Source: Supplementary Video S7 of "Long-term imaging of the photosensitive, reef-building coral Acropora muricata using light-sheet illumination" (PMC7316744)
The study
The authors build a wide light-sheet microscope (L-SPI) for small living colonies of the reef-building coral Acropora muricata, and test how the animals respond to different levels of blue excitation light.

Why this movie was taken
It is a long recording at a low excitation level (488 nm, 9.2 mW/cm2). One polyp with its tentacles and the surrounding coral tissue, part of a small multi-polyp colony, is seen from above. No dye is added: green is the autofluorescence of the coral tissue, magenta the chlorophyll autofluorescence of the symbiotic algae (zooxanthellae) in the tissue. The first and last frames show a single merged panel. Z-stacks were taken one after another without pause; each frame is probably a maximum intensity projection of one stack. The printed clock runs from 0.0 to 6.0 h over 130 frames, about 2.8 min apart if evenly spaced. No scale bar is visible in the frames seen.

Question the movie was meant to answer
What do the polyp, the coral tissue and the zooxanthellae do, if anything, during hours of continuous imaging at this light level?

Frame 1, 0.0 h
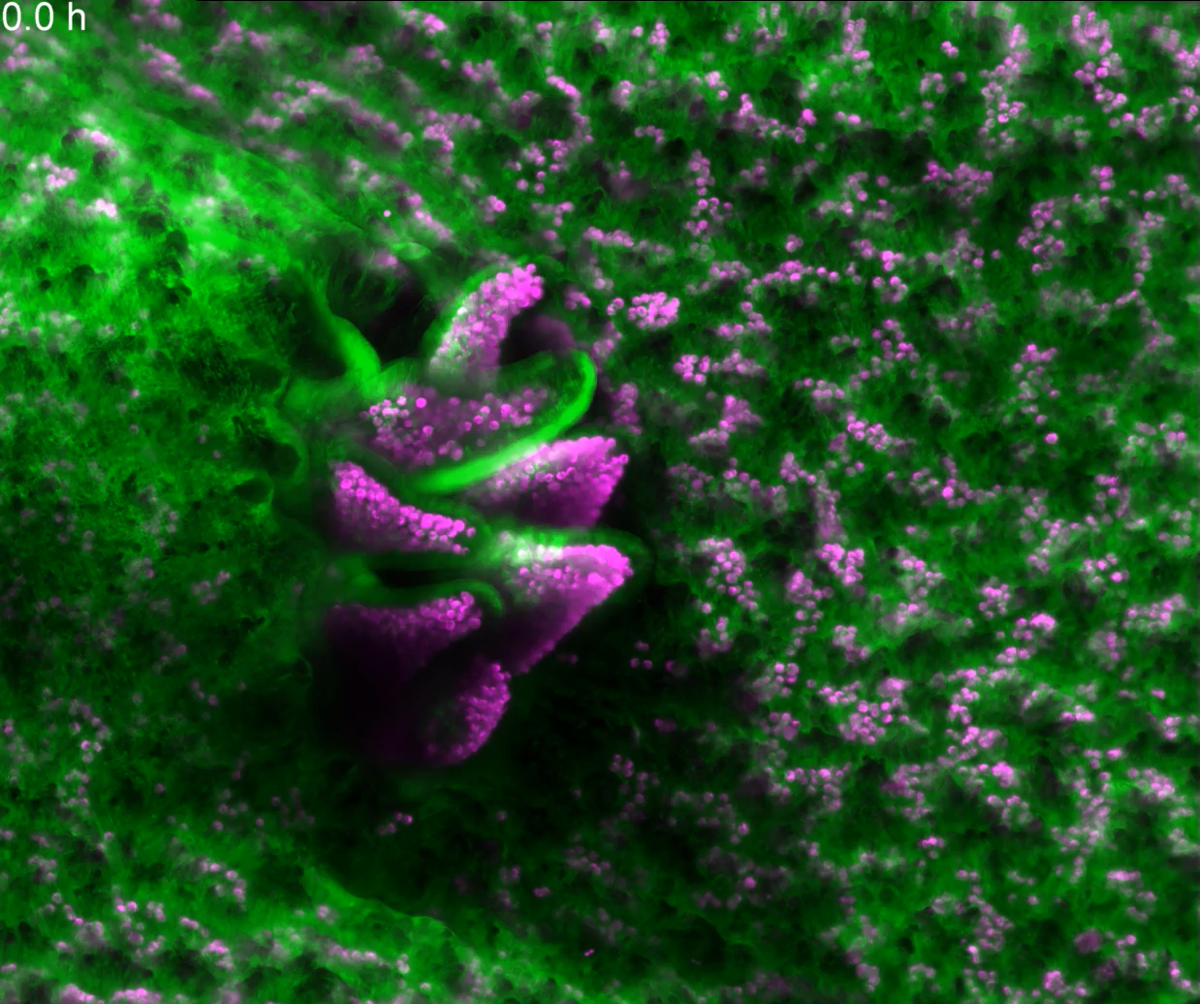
A coral polyp is a two-layered animal. An outer epidermis faces the seawater, and an inner gastrodermis lines the gut, hollow tentacles and shared canals of the sheet (coenosarc) joining it to its neighbours. In reef corals the gastrodermal cells house algae inside vacuoles; the algae pass on photosynthate and receive CO2 and nutrients. The tissue autofluorescence comes largely from GFP-like proteins, probably mostly epidermal here. Muscle and a nerve net extend or withdraw the tentacles; in the authors' companion recording, a polyp that opened at this light level retracted at 59.7 mW/cm2. The experiment asks whether six hours of low blue excitation provokes contraction, alters the tissue or makes the coral lose algae.

At the start, the polyp shows at least seven tentacles, short and bunched around the mouth region, which is not itself visible; it is probably only partly expanded, though one frame cannot separate a resting posture from a response to handling or light. Algae crowd the tentacles as individually resolved round cells beneath a smooth, alga-free tissue rim, as expected for symbionts in an inner layer. In the coenosarc they form scattered clusters and short rows, separated by tissue with few algae. Their chlorophyll signal is strong and the tissue looks continuous, so the symbiosis appears intact. The dim tissue beside the polyp may simply be shadowed from the sheet.

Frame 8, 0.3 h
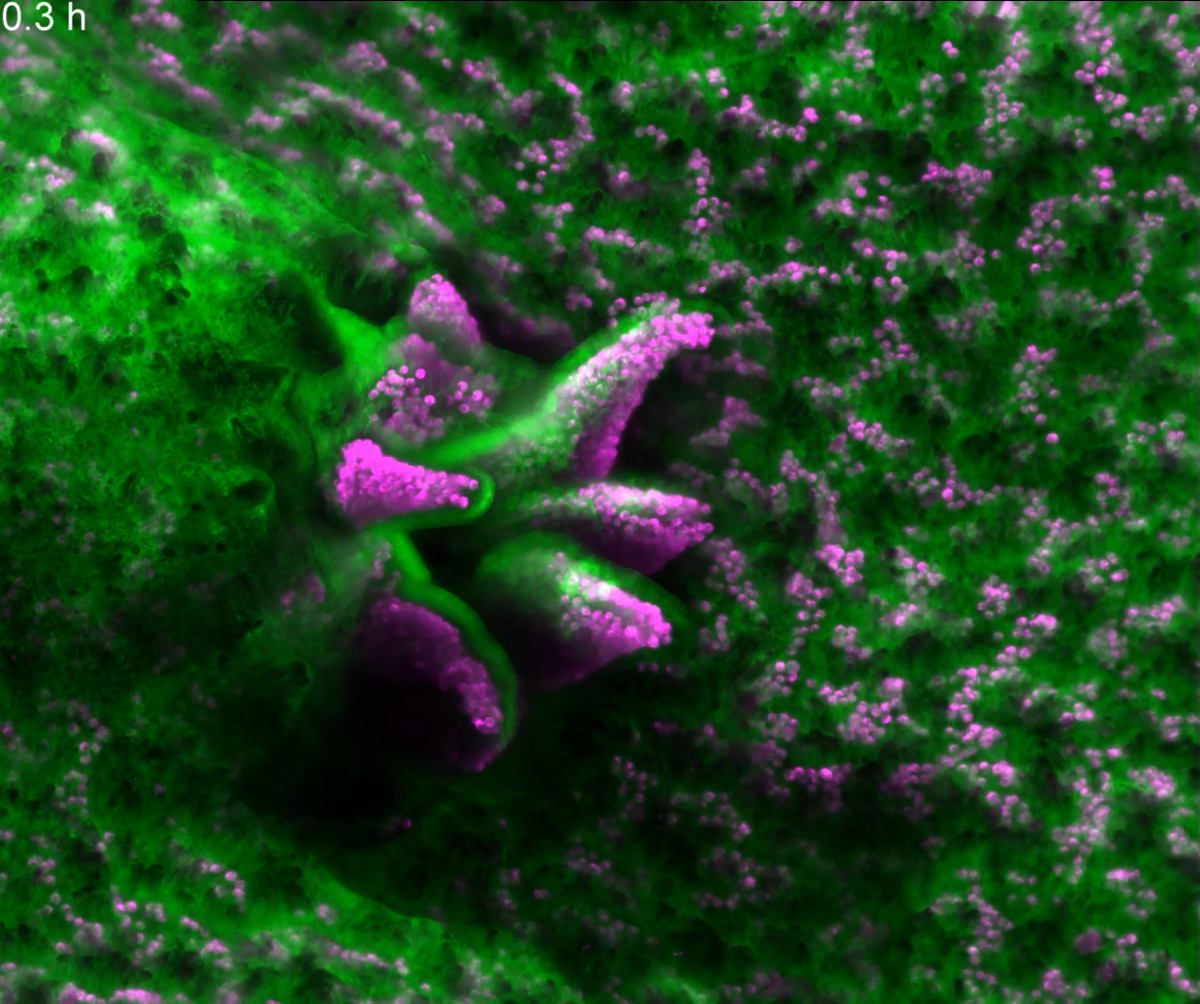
The polyp is actively moving its tentacles and finishes the interval more open. For roughly the first quarter hour the tentacles bend, foreshorten and recover individually while remaining bunched. Between the last two stacks, minutes apart, they splay: a long tentacle now reaches far over the coenosarc, two neighbours point outward, and the lowest curves away from the group. Three tentacles point outward where two did before, so the long one was probably folded behind the broad upper tentacle and has just unfolded. The upper tentacle looks shorter, so this is not uniform lengthening.

A hydrostatic skeleton explains such speed. In cnidarians generally, longitudinal muscle shortens or bends a tentacle, whereas relaxing it while circular muscle squeezes the enclosed fluid lengthens it. Similar action here is probable, but the muscles are not visible.

Algae travel with the tentacle tissue, while most coenosarc clusters keep their arrangement; those beside the polyp are lost from view beneath the extended tentacle. So muscles move the host without visible algal loss. Partial opening argues against sustained light-induced contraction so far, although light could still influence individual bends.

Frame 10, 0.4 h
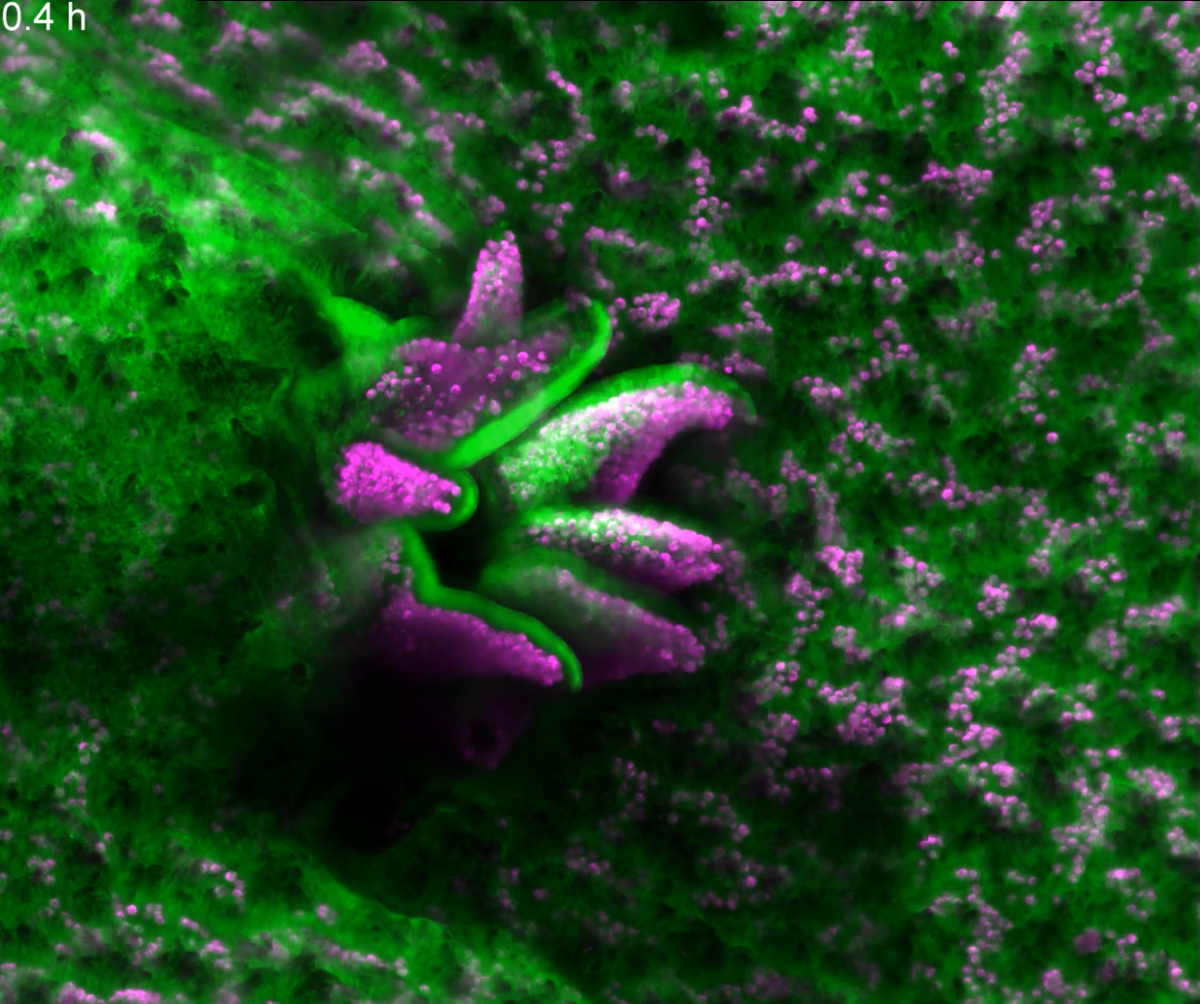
The polyp keeps its crown open while individual tentacles change posture in different ways, which suggests local muscle control rather than a whole-polyp withdrawal. The upper tentacle lengthens and narrows steadily over these few minutes, the shape change expected when a fluid-filled tube is squeezed around its girth. The longest tentacle swings away from its upper neighbour and arches, while the lowest sweeps across toward the adjacent tentacle, probably by stronger shortening along one side. The small central tentacle shortens slightly.

These movements separate overlapping tentacles, exposing the broad upper one's alga-free rim and, beneath the lowest, the dim tentacle that the lowest had covered, so at least eight are now visible. A coenosarc cluster beside the longest tentacle also comes clearly into view as it swings away, supporting cover rather than loss of algae. The weaker algal signal in the tentacle next to the lowest probably reflects rotation or shadowing, since no algae are seen leaving. The surrounding coenosarc stays put.

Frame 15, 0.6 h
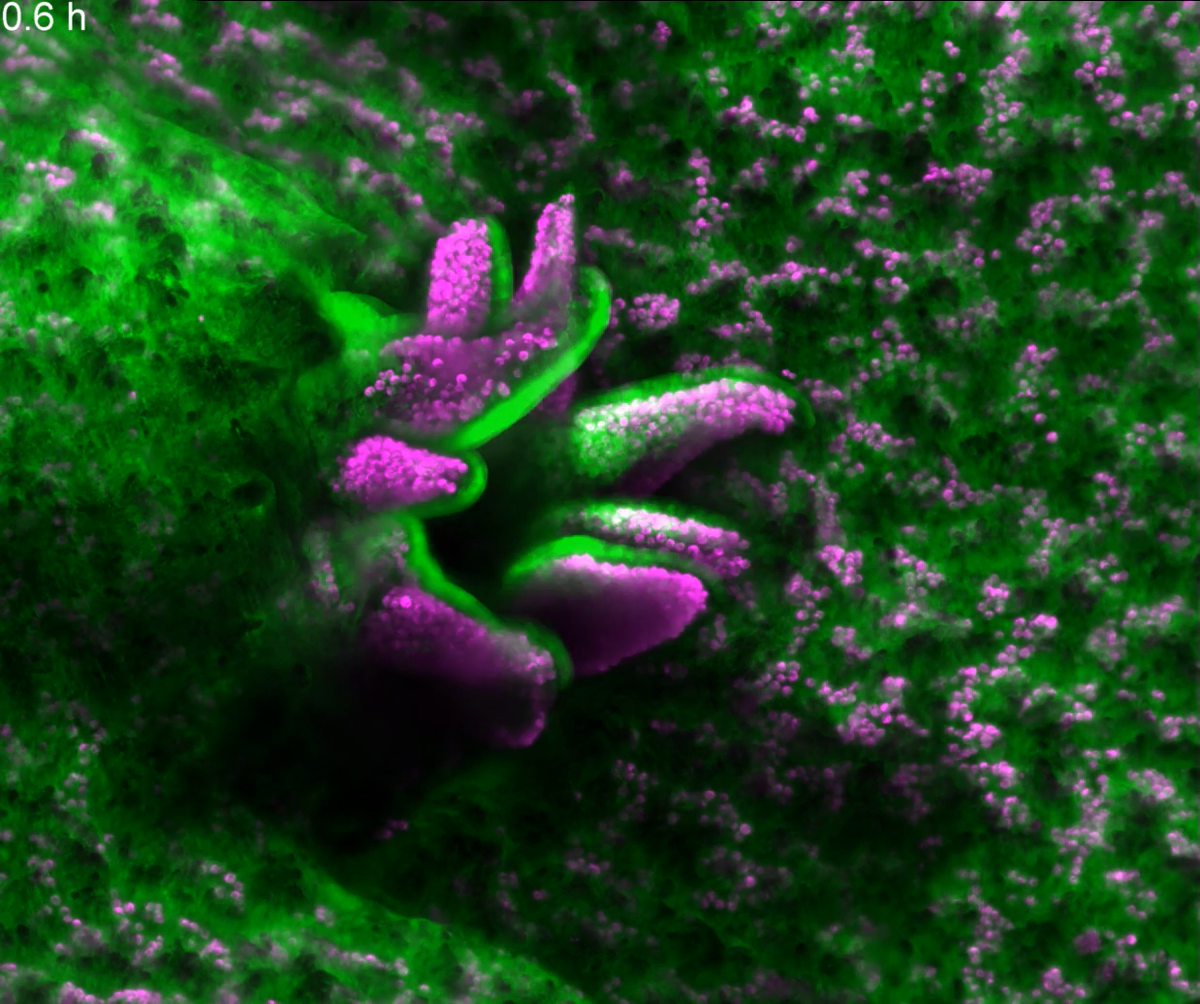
The polyp opens further and brings another tentacle into the crown while the existing ones keep adjusting. Behind the broad upper tentacle a small alga-packed knob appears, and one stack later, about three minutes, it stands as a blunt tentacle with its own alga-free rim. Such speed means extension or unfolding of an existing tentacle, probably by fluid pressure, rather than growth. At least nine are now visible; Acropora polyps typically have twelve.

The slender upper tentacle lengthens further, and the longest straightens and reaches outward. Its visible base then shifts away from the centre, widening the gap between opposing tentacles, probably because the oral disc is expanding or the tentacles are leaning out. The tentacle next to the lowest regains strong chlorophyll signal as its rim turns into view, supporting rotation or shadow over algal loss.

A large chlorophyll-bearing body appears over the coenosarc in one stack, then is gone. It could be a drifting organism or an expelled algal clump, but its source is unseen, and the coenosarc clusters stay in place.

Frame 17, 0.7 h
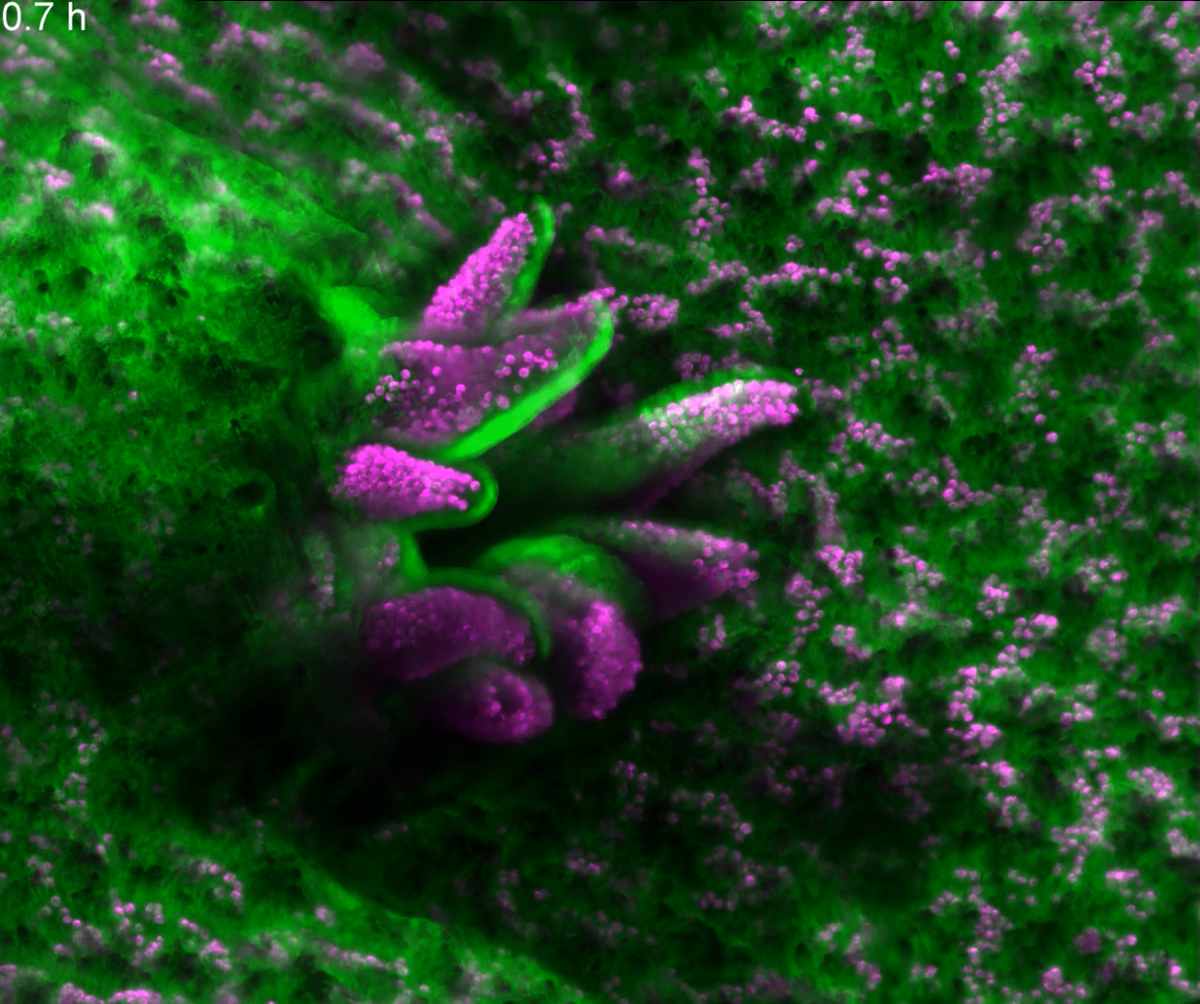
The polyp now bends some tentacles strongly while others hold still, more evidence for local muscle control than for whole-animal withdrawal. Over the first stack interval the changes are small: the newly emerged upper tentacle lengthens and leans toward its slender neighbour. The lowest tentacle draws back, uncovering more of the one beneath it.

Within the next few minutes, the broad tentacle next to the lowest curls sharply toward it, and the slender upper tentacle swings down behind the broad upper one until little more than its tip shows. One-sided shortening of longitudinal muscle probably drives both bends. The hidden lower tentacle comes into clear view with its algae ringing a dark centre, perhaps a near end-on view of the hollow tube or of an alga-poor tip.

The longest tentacle keeps its reach, but algae near its base fade from view, more likely through shadowing or a change of angle than loss. The coenosarc clusters remain in place, so there is still no sign of bleaching.

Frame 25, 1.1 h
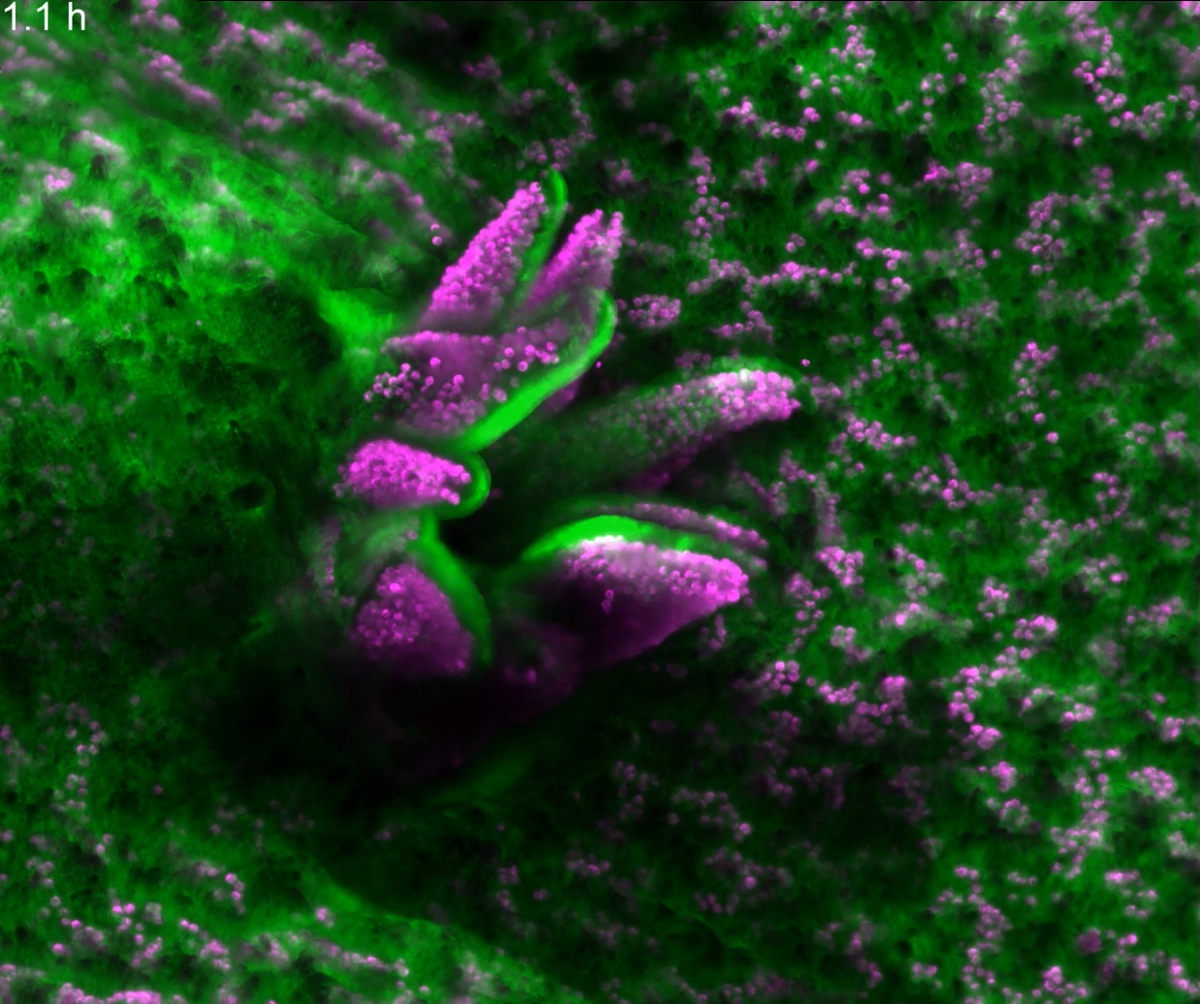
The polyp reverses last interval's two strong bends within one or two stacks, then mostly holds its crown open. The broad tentacle beside the lowest uncurls and points outward, while the slender upper one swings back from behind its broad neighbour. Such quick recovery shows these were reversible movements, probably relaxation of longitudinal muscle on the bent side with fluid pressure straightening the tube. For the next quarter hour, movement is limited mainly to the broad upper tentacle, whose tip swings out over the central gap at 1.0 h and returns, while the broad tentacle opposite briefly shortens.

The lowest tentacle then bends sharply downward between the final stacks, widening the gap at the crown's centre; the mouth is still not identifiable. The tentacle with ringed algae is hidden at 0.8 h, shows its ring again soon after, and fades to a faint outline only as the lowest bends down beside it. That timing favours cover or shadow over loss of its algae.

Another large chlorophyll-bearing body appears over the coenosarc in a single stack. Its source is unseen, so a passing organism and an expelled clump both remain possible. The coenosarc clusters stay in place, so the polyp remains active without visible bleaching or sustained contraction.

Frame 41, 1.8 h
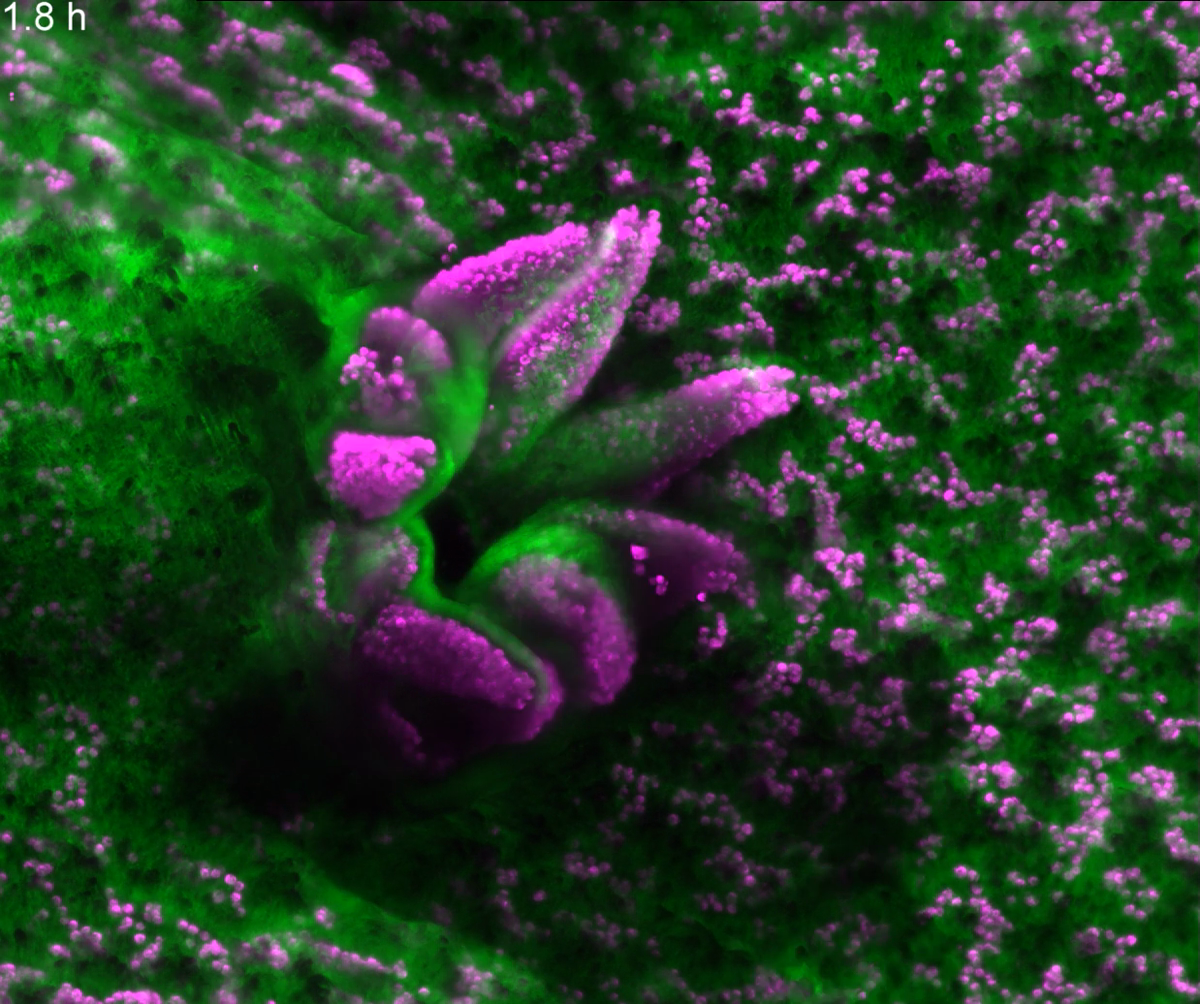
The polyp keeps moving tentacles one at a time, or a few in succession, within an open crown. The lowest tentacle rebounds within a few minutes, and the ring of algae hidden last time reappears beside its tip, favouring cover over retraction. The broad tentacle next to it curls by 1.3 h, straightens at 1.4 h and curls again at the end. The broad upper tentacle follows each curl by a stack: it rounds into a knob at 1.4 h, recovers in the next stack, then folds again at 1.8 h, exposing its two upper neighbours. Two repeats are suggestive only, but a signal in the nerve net could pass from one tentacle to the other. The upper neighbours stay extended, so this is not a whole-polyp withdrawal.

Bright chlorophyll-bearing particles gather near the tip of the tentacle behind the curling one: one at 1.2 h, several by 1.6 h. They stand apart from its embedded algae, so mucus may be holding expelled symbionts or captured particles; no release is seen. Large bodies again appear briefly over the coenosarc, whose clusters stay in place. The chlorophyll signal rises by about a quarter in one stack at 1.4 h, background included, so this is an imaging change and not an algal response.

